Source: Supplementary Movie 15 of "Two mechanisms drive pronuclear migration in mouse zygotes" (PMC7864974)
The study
The authors inject mouse eggs with mRNAs for fluorescent markers, fertilize them in vitro, and film the live zygotes by confocal microscopy. They disturb parts of the cytoskeleton and track the male and female pronuclei, which enclose the paternal and maternal chromosomes, relative to the cell centre.

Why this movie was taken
It tests the role of microtubules. Two zygotes are shown: top, DMSO (solvent control); bottom, 10 µM nocodazole, a drug that depolymerizes microtubules, added shortly before pronuclei form. Both express H2B-mCherry (DNA, magenta; maximum projection of the whole cell) and MyrGFP (cell surface, white; single equatorial section). DNA is also present in the second polar body, the small cell that takes the excess maternal DNA in meiosis II. Frames are 15 min apart; the printed clock runs from -0.25 h to 11.75 h, with 0 h being pronuclear formation. Scale bar 10 µm.

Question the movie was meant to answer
Does depolymerizing microtubules change the movement or final position of the two pronuclei, and if so, when?

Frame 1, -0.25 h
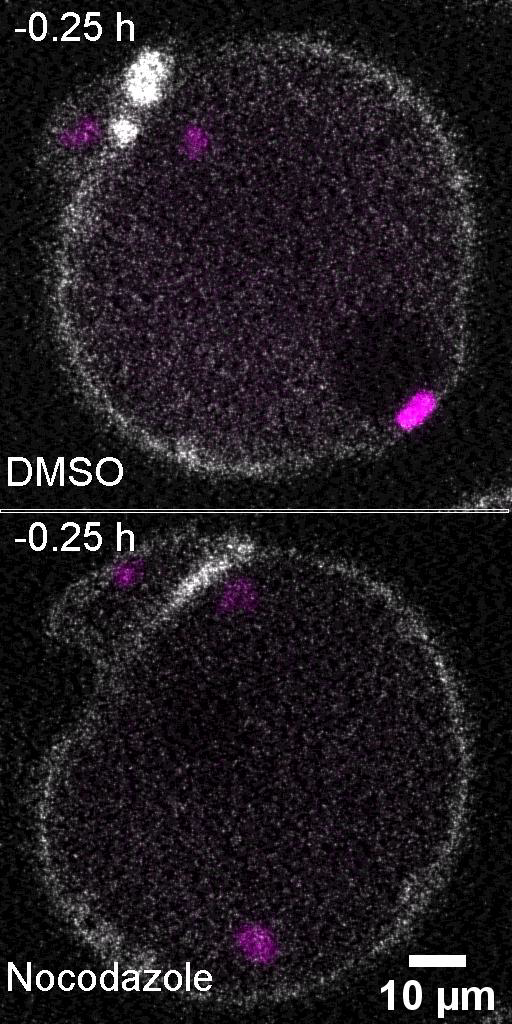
Each zygote has just finished meiosis II and now holds two separate sets of chromosomes that must be packaged into pronuclei and brought together near the cell centre before the first mitosis. The maternal set starts beneath the second polar body, and the paternal set starts wherever the sperm entered. The mouse sperm brings no functional centrosome, so the zygote's microtubules come from scattered, acentriolar organizing centres. Dynein can haul cargo along such microtubules, while cortical and cytoplasmic actin could provide a separate force. Nocodazole removes the first system, so any movement that persists should be largely microtubule-independent.

Both zygotes are at the starting line. H2B-mCherry marks three DNA masses in each: one in the polar body, one just inside the egg beside it, presumably maternal, and a distant one, presumably paternal. In the control, the paternal chromatin is a dense, bright rod against the cortex, so it still looks compact, and the cell surface bulges over it, probably a fertilization cone. In nocodazole it is rounder, dimmer and roughly 10 µm inside a smooth outline, suggesting that this zygote is a little ahead or that its sperm chromatin lies differently in depth, which the projection hides. MyrGFP outlines a polar body already set apart from the treated egg, with strong membrane signal between them. No drug effect on migration can be judged yet.

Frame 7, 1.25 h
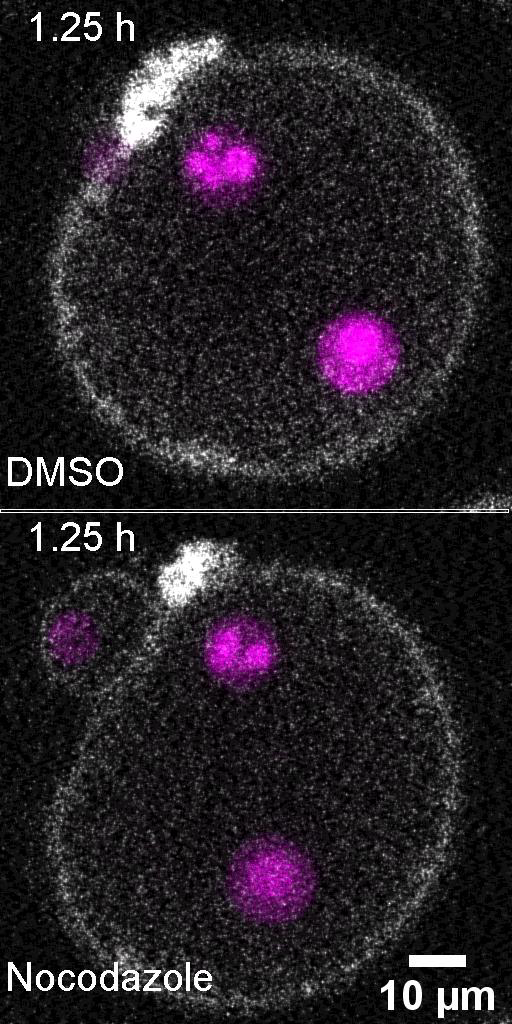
Both zygotes assemble their pronuclei and move them off the cortex, and this first, fast step does not need intact microtubules. The control's paternal chromatin rounds up at the cortex, then detaches and jumps about 8 µm inward between 0.25 and 0.5 h before slowing. The bulge over it flattens in the same 15 min, so recoil of the fertilization cone, probably driven by cortical actin, may push it in; actin is not labelled. With nocodazole, the paternal pronucleus starts deeper and travels somewhat less, about 11 against 14 µm, mostly between 0 and 0.5 h, then nearly stalls. The treated maternal chromatin first shifts about 6 µm outward, to the cortex beside the polar body, at 0 h, then jumps about 12 µm inward between 0.25 and 0.5 h. The egg's centre moves far less, so most of that jump is real transport. The outward shift may belong to the end of polar-body separation, or to a tilt of the egg.

All four pronuclei swell and become rounder, so nuclear growth also proceeds in nocodazole. H2B-mCherry gathers into several round, bright patches in the maternal pronuclei and one broader patch in the control's paternal one. Each pair remains about 40 µm apart, so the later, centring phase is still untested.

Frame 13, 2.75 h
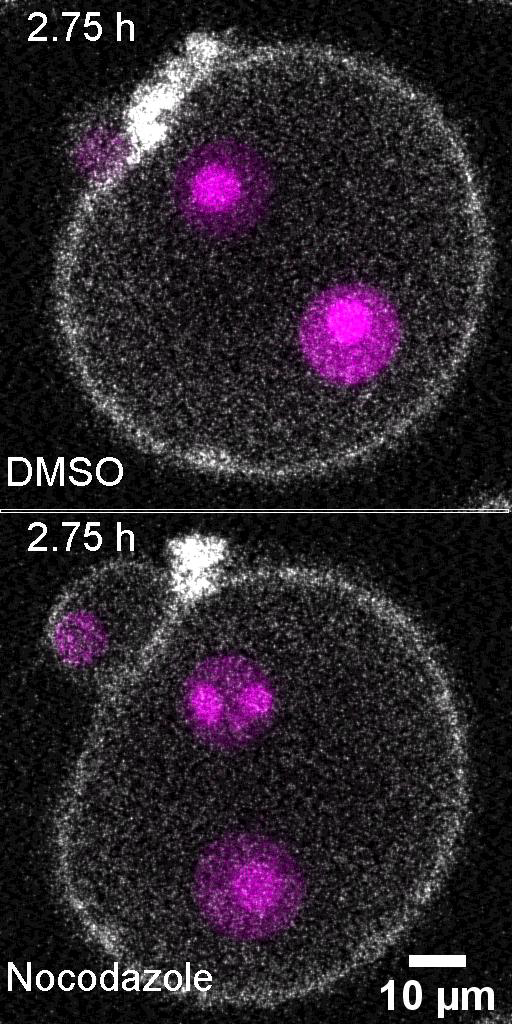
Both zygotes now bring their pronuclei closer by slow drift, and they have not yet diverged overall: each pair narrows from about 41 µm to 33-34 µm. The contributions differ, though. In the control both pronuclei creep inward by roughly 4 µm. With nocodazole the maternal pronucleus advances steadily by about 9 µm, while the paternal one shifts a little sideways but gets no nearer the centre. Something other than microtubules can therefore probably carry the maternal pronucleus inward, plausibly cytoplasmic actin, which centres nuclei in mouse oocytes. The stalled paternal pronucleus may be an early sign of lost microtubule transport, but one cell cannot establish that.

All four pronuclei keep swelling by about 3 µm in diameter, as expected if nuclear import continues, and diffuse H2B-mCherry surrounds the bright patches. The control's maternal patches coalesce into one mass by about 2 h, whereas the treated pronucleus keeps two. Fusing nucleolar precursors could explain this, or patches simply overlapping in the projection.

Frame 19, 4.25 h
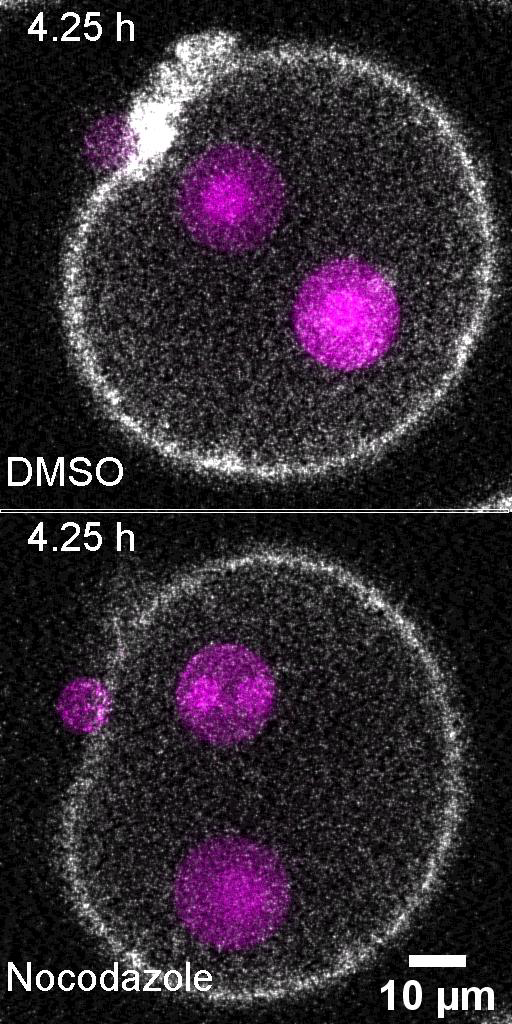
The two zygotes now begin to diverge: the control keeps bringing its pronuclei together, while the nocodazole-treated one stops. In DMSO the pair closes from about 34 to 29 µm, fastest toward the end, with the paternal pronucleus covering most of the inward distance. This fits dynein pulling on acentriolar microtubules. The treated pair holds near 33 µm until 3.5 h, then widens to about 35 µm. Its maternal pronucleus no longer advances and its paternal one lies slightly farther from the centre, as expected if microtubule transport is lost.

The widening itself may be passive. The treated polar body's DNA shifts about 12 µm along the egg surface, and the bright membrane beside it leaves the equatorial section, so the egg may have rolled or its polar body slid. Rolling need not be the whole explanation, because another nocodazole zygote in the same study also pauses and widens by 2-3 µm at this stage.

All four pronuclei grow by 1-1.5 µm. Their H2B-mCherry patches lose contrast, clearly in the paternal pronuclei, whereas the maternal ones still show one patch (control) or two (nocodazole). Chromatin loosening, or new H2B filling the nucleoplasm around the patches, could explain this; neither appears to need microtubules.

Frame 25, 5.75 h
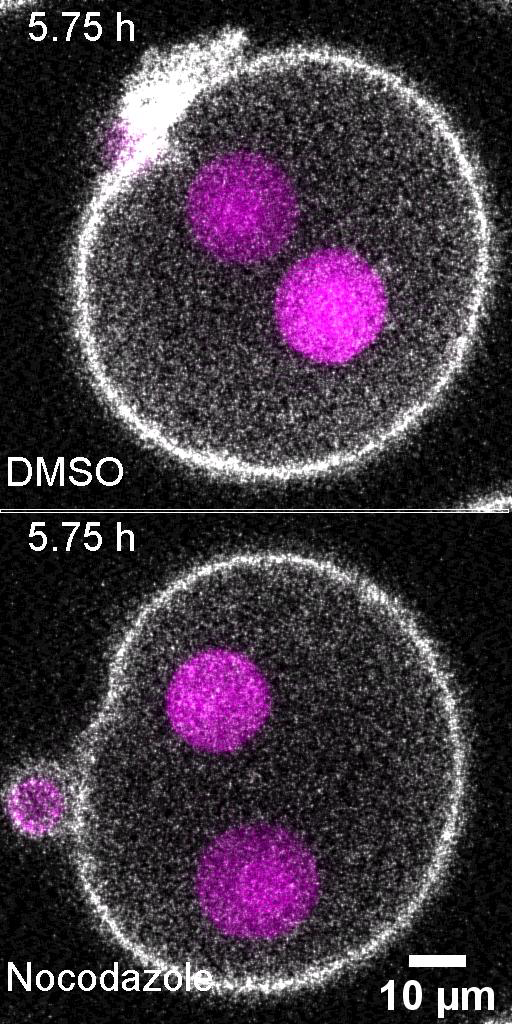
The control keeps drawing its pronuclei together at a steady 3-4 µm per hour. Their centres close from about 29 to 23 µm, leaving only a few micrometres between their surfaces. Both move inward, the paternal one slightly more, as expected if dynein pulls each along acentriolar microtubules.

The nocodazole pair stays apart, near 35 µm until about 5.25 h, then shortens to about 33 µm. Its paternal pronucleus ends some 2 µm nearer the centre, but its maternal one gains almost nothing. Residual actin-driven movement could explain this, but so could rotation: the line joining the pronuclei turns about 10° in the same sense as the polar body, which travels another 20 µm or so until its membrane enters the equatorial section. Partial rolling of the egg would shorten the projected distance; the polar body's larger shift suggests it also slides.

In nocodazole, the two maternal H2B-mCherry patches fade from view by about 5.25 h, mainly because the nucleoplasm around them brightens, and the control's central mass also softens. Import of newly made H2B-mCherry therefore probably contributes, alongside any loosening of chromatin, and continues without microtubules.

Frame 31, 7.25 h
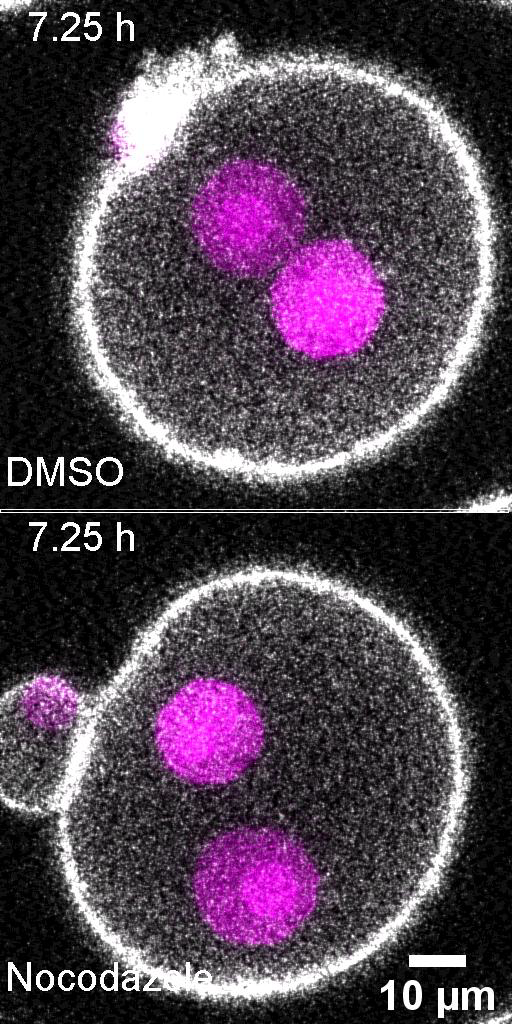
The control completes the approach: its pronuclei close from about 23 to 20 µm between centres, so their outlines meet by about 7 h. They slow to roughly 2 µm per hour and sit almost equally either side of the cell centre. This is what acentriolar microtubules with dynein would probably achieve. A depth offset could still separate them, since the projection hides it.

The nocodazole pronuclei also near each other, from about 33 to 28 µm, so closing has not stopped, but a gap of about 8 µm remains. The smaller, brighter pronucleus does most of the moving, about 3 µm inward relative to its egg against 1 µm for the larger one. Most of the shortening comes before 6.5 h. The polar body now reverses: its DNA swings back about 18 µm toward the smaller pronucleus, partly within the polar body, while the line joining the pronuclei keeps turning in its earlier sense. Simple rolling of the whole egg would carry both the same way, so it explains this interval poorly; residual actin-driven transport is more plausible, though unproven.

H2B-mCherry again concentrates in an off-centre patch in the larger treated pronucleus and more weakly in the control's maternal one, so the earlier fading was not permanent. H2B or chromatin may be regathering around nucleolar precursors.

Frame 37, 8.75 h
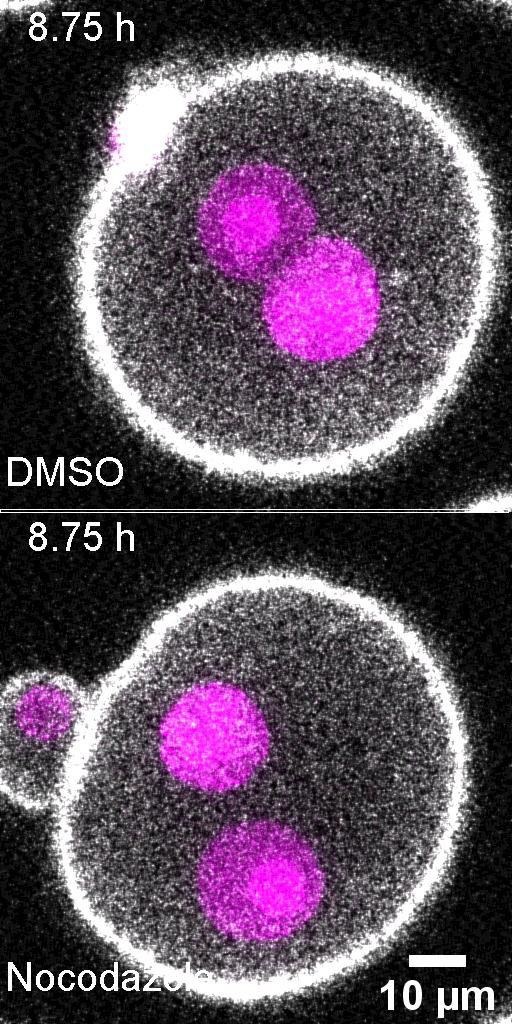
The control's pronuclei have reached the cell centre and are now mostly held there. Their centres ease from about 20 to 17-18 µm apart, less than the sum of their radii, so they are either pressing together or partly stacked in depth, which the projection cannot separate. Their midpoint stays within 1-2 µm of the cell centre. Inward microtubule-based pulling roughly balanced on all sides would do this.

The nocodazole pronuclei still approach, but slowly and off-centre: they close from about 28 to 26-27 µm, leaving a gap of 5-6 µm. Each moves only about 1 µm inward relative to the egg, and their midpoint stays 5-6 µm from the cell centre. The polar body barely shifts, so rolling does not explain this interval; weak actin-driven movement is plausible.

H2B-mCherry forms a clearer patch in the control's maternal pronucleus and keeps one in the larger treated pronucleus, supporting a regathering of H2B or chromatin, probably around nucleolar precursors, without needing microtubules. The other two pronuclei are now too bright for the display to show whether they also hold a patch. Neither zygote shows condensed mitotic chromosomes.

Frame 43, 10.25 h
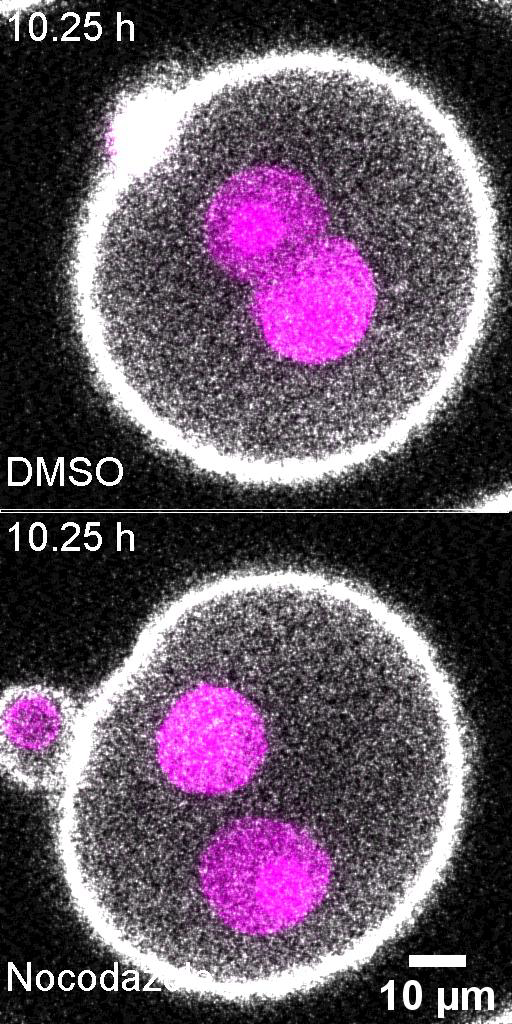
The control keeps its pronuclei together at the cell centre, while the nocodazole pair stalls short of contact and then creeps slightly closer. In DMSO the projected centres ease from about 17-18 to 15 µm apart, mostly before 9.75 h, while their midpoint stays within 1-2 µm of the cell centre. The two outlines overlap by several micrometres yet stay nearly round, which favours partial stacking in depth over strong mutual flattening. Balanced microtubule-based pulling may hold them there.

Without microtubules, the pair stays at about 26.4 µm from 8.75 to 9.75 h, then shortens by about 1 µm to 25 µm, leaving a gap of about 4 µm and a midpoint still 5-6 µm off-centre. Any residual actin-driven transport is therefore very weak now, but not absent. The polar body's section shrinks as its DNA shifts about 3 µm, so it probably tilts out of plane.

The H2B-mCherry patch remains visible in both the control's maternal pronucleus and the larger treated one. Its contrast falls as the nucleoplasm brightens, but the patch itself is at the display's ceiling, so this says little about the chromatin. Neither zygote shows mitotic chromosomes.

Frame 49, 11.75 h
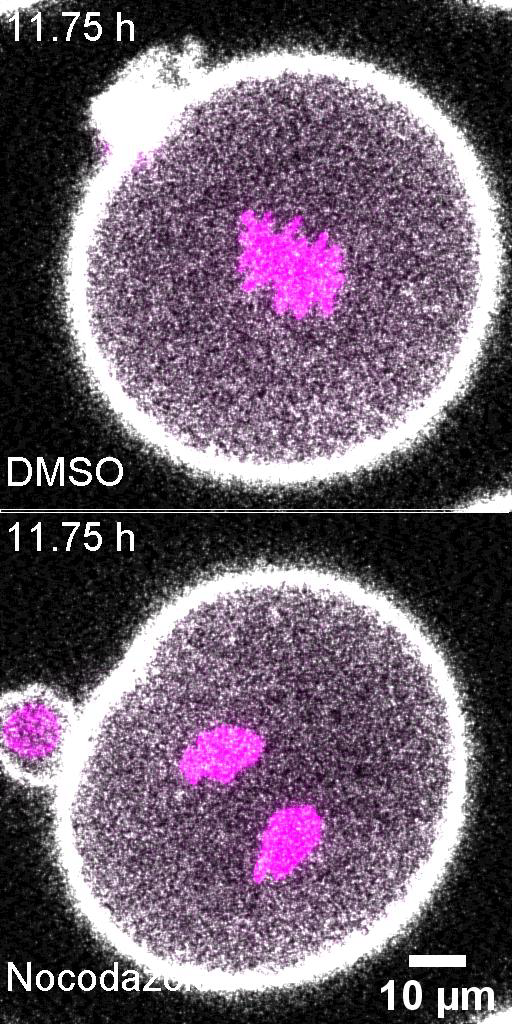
Both zygotes enter mitosis, but only the control unites its parental chromosomes. In DMSO, chromatin resolves into condensed threads by 10.75-11 h, earliest in the maternal pronucleus; in nocodazole this is faint at 11 h. Both lose their pronuclear envelopes between 11 and 11.25 h, as H2B-mCherry spreads through the cytoplasm, probably the unbound pool escaping. Mitotic entry therefore needs neither intact microtubules nor touching pronuclei.

The control's chromosomes gather into one central mass by 11.5 h, with arms still projecting, consistent with prometaphase on a forming spindle, although tubulin is unlabelled. In nocodazole, each set collapses into its own compact oval. Their centres close from about 25 to 19 µm, mostly by 11.5 h, then stop. Each oval lies almost wholly inside the area its pronucleus had occupied, toward the side facing its partner, so compaction within the old nuclear territory could account for the shortening without any further transport. In other mouse zygotes given nocodazole around envelope breakdown, the two sets likewise never merge and move without direction [PMC4725770].

In this pair, nocodazole spares the initial inward step but impairs later approach and centring. Neither zygote shows anaphase.

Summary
After meiosis II, a mouse zygote must bring two distant chromosome sets together near its centre before mitosis. Both zygotes first moved their newly forming pronuclei off the cortex, fastest before about 0.5 h. The centres of each pair went from about 61 µm apart at -0.25 h to about 40 µm at 1.25 h. This step survived nocodazole. In the control, the bulge over the sperm chromatin flattened as the paternal pronucleus jumped inward, so cortical actin probably drives it, although actin was unlabelled.

A slower phase followed. The control pair closed from 33-34 µm at 2.75 h to 23 µm at 5.75 h, its outlines met by about 7 h, and it then stayed central, as dynein pulling along acentriolar microtubules would predict. In another untreated zygote of this study, labelled microtubules are sparse in the first half hour and dense by several hours, which fits this order. The treated pair stopped closing until about 5.25 h, crept to about 25 µm by 10.25 h and never touched. Pronuclei swelled to roughly 20 µm in both zygotes.

Both lost their envelopes at 11-11.25 h. By 11.75 h, the control held one central chromosome mass, the treated zygote two compact ones.

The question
Yes, in this pair, mainly in the later phase. Up to 1.25 h both zygotes make a similar inward move. At 2.75 h both pairs are still 33-34 µm apart, although the treated paternal pronucleus has already stalled. The split is clear by 4.25 h (29 versus 35 µm) and 5.75 h (23 versus 33 µm). At 8.75 h the control pronuclei overlap centrally, while the treated ones remain separate and 5-6 µm off-centre; at 11.75 h their chromosomes are still apart.

The movie answers only partly. It shows one zygote per condition, distances are projected, the treated egg may roll, and tubulin is unlabelled, so residual microtubules and dynein's role are untested. A second nocodazole zygote, the Rab11a control in Supplementary Movie 20, pauses near 33 µm at 4-5 h but then closes to about 22 µm by 7.25 h, nearly touching though still off-centre. The pause thus recurs, but the lasting gap varies. Actin can also move pronuclei: cytochalasin D given during migration abolished it in other mouse zygotes [PMC4725770].

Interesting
1. Around envelope breakdown, the treated chromosome sets close from about 25 to 19 µm, mostly by 11.5 h, faster than in the preceding hours. Each mass ends 86-100% inside its former pronucleus, so compaction toward the facing side is enough to explain it. The cytoplasmic actin meshwork is dismantled around this stage [PMC4725770], which makes gathering by actin less likely. I am confident of the shortening, moderately of the cause. Adding cytochalasin D at this stage, with tubulin and F-actin reporters, would test it.

2. H2B-mCherry patches form, fade by about 5.75 h and return by 8.75 h, in the control's maternal pronucleus and the treated zygote's larger, presumably paternal one. The other two saturate the display, so no parental difference can be read. The patches are round, and the control's maternal ones merge like nucleolar precursors, which fuse from several into one in mouse zygotes [PMC6101414]; brightening nucleoplasm also hides them. Confidence is moderate for the cycle and low for its cause. Nucleolar labelling at unsaturated exposure would test it.

3. The treated polar body's DNA shifts about 30 µm along the egg by 5.5 h, then swings back about 20 µm by 7.25 h. The line joining the pronuclei keeps turning one way throughout, so rolling of the whole egg is unlikely to explain the return. Losing midbody microtubules might loosen the attachment. Confidence is low. Surface beads and a midbody marker, filmed in 3D, would separate these.

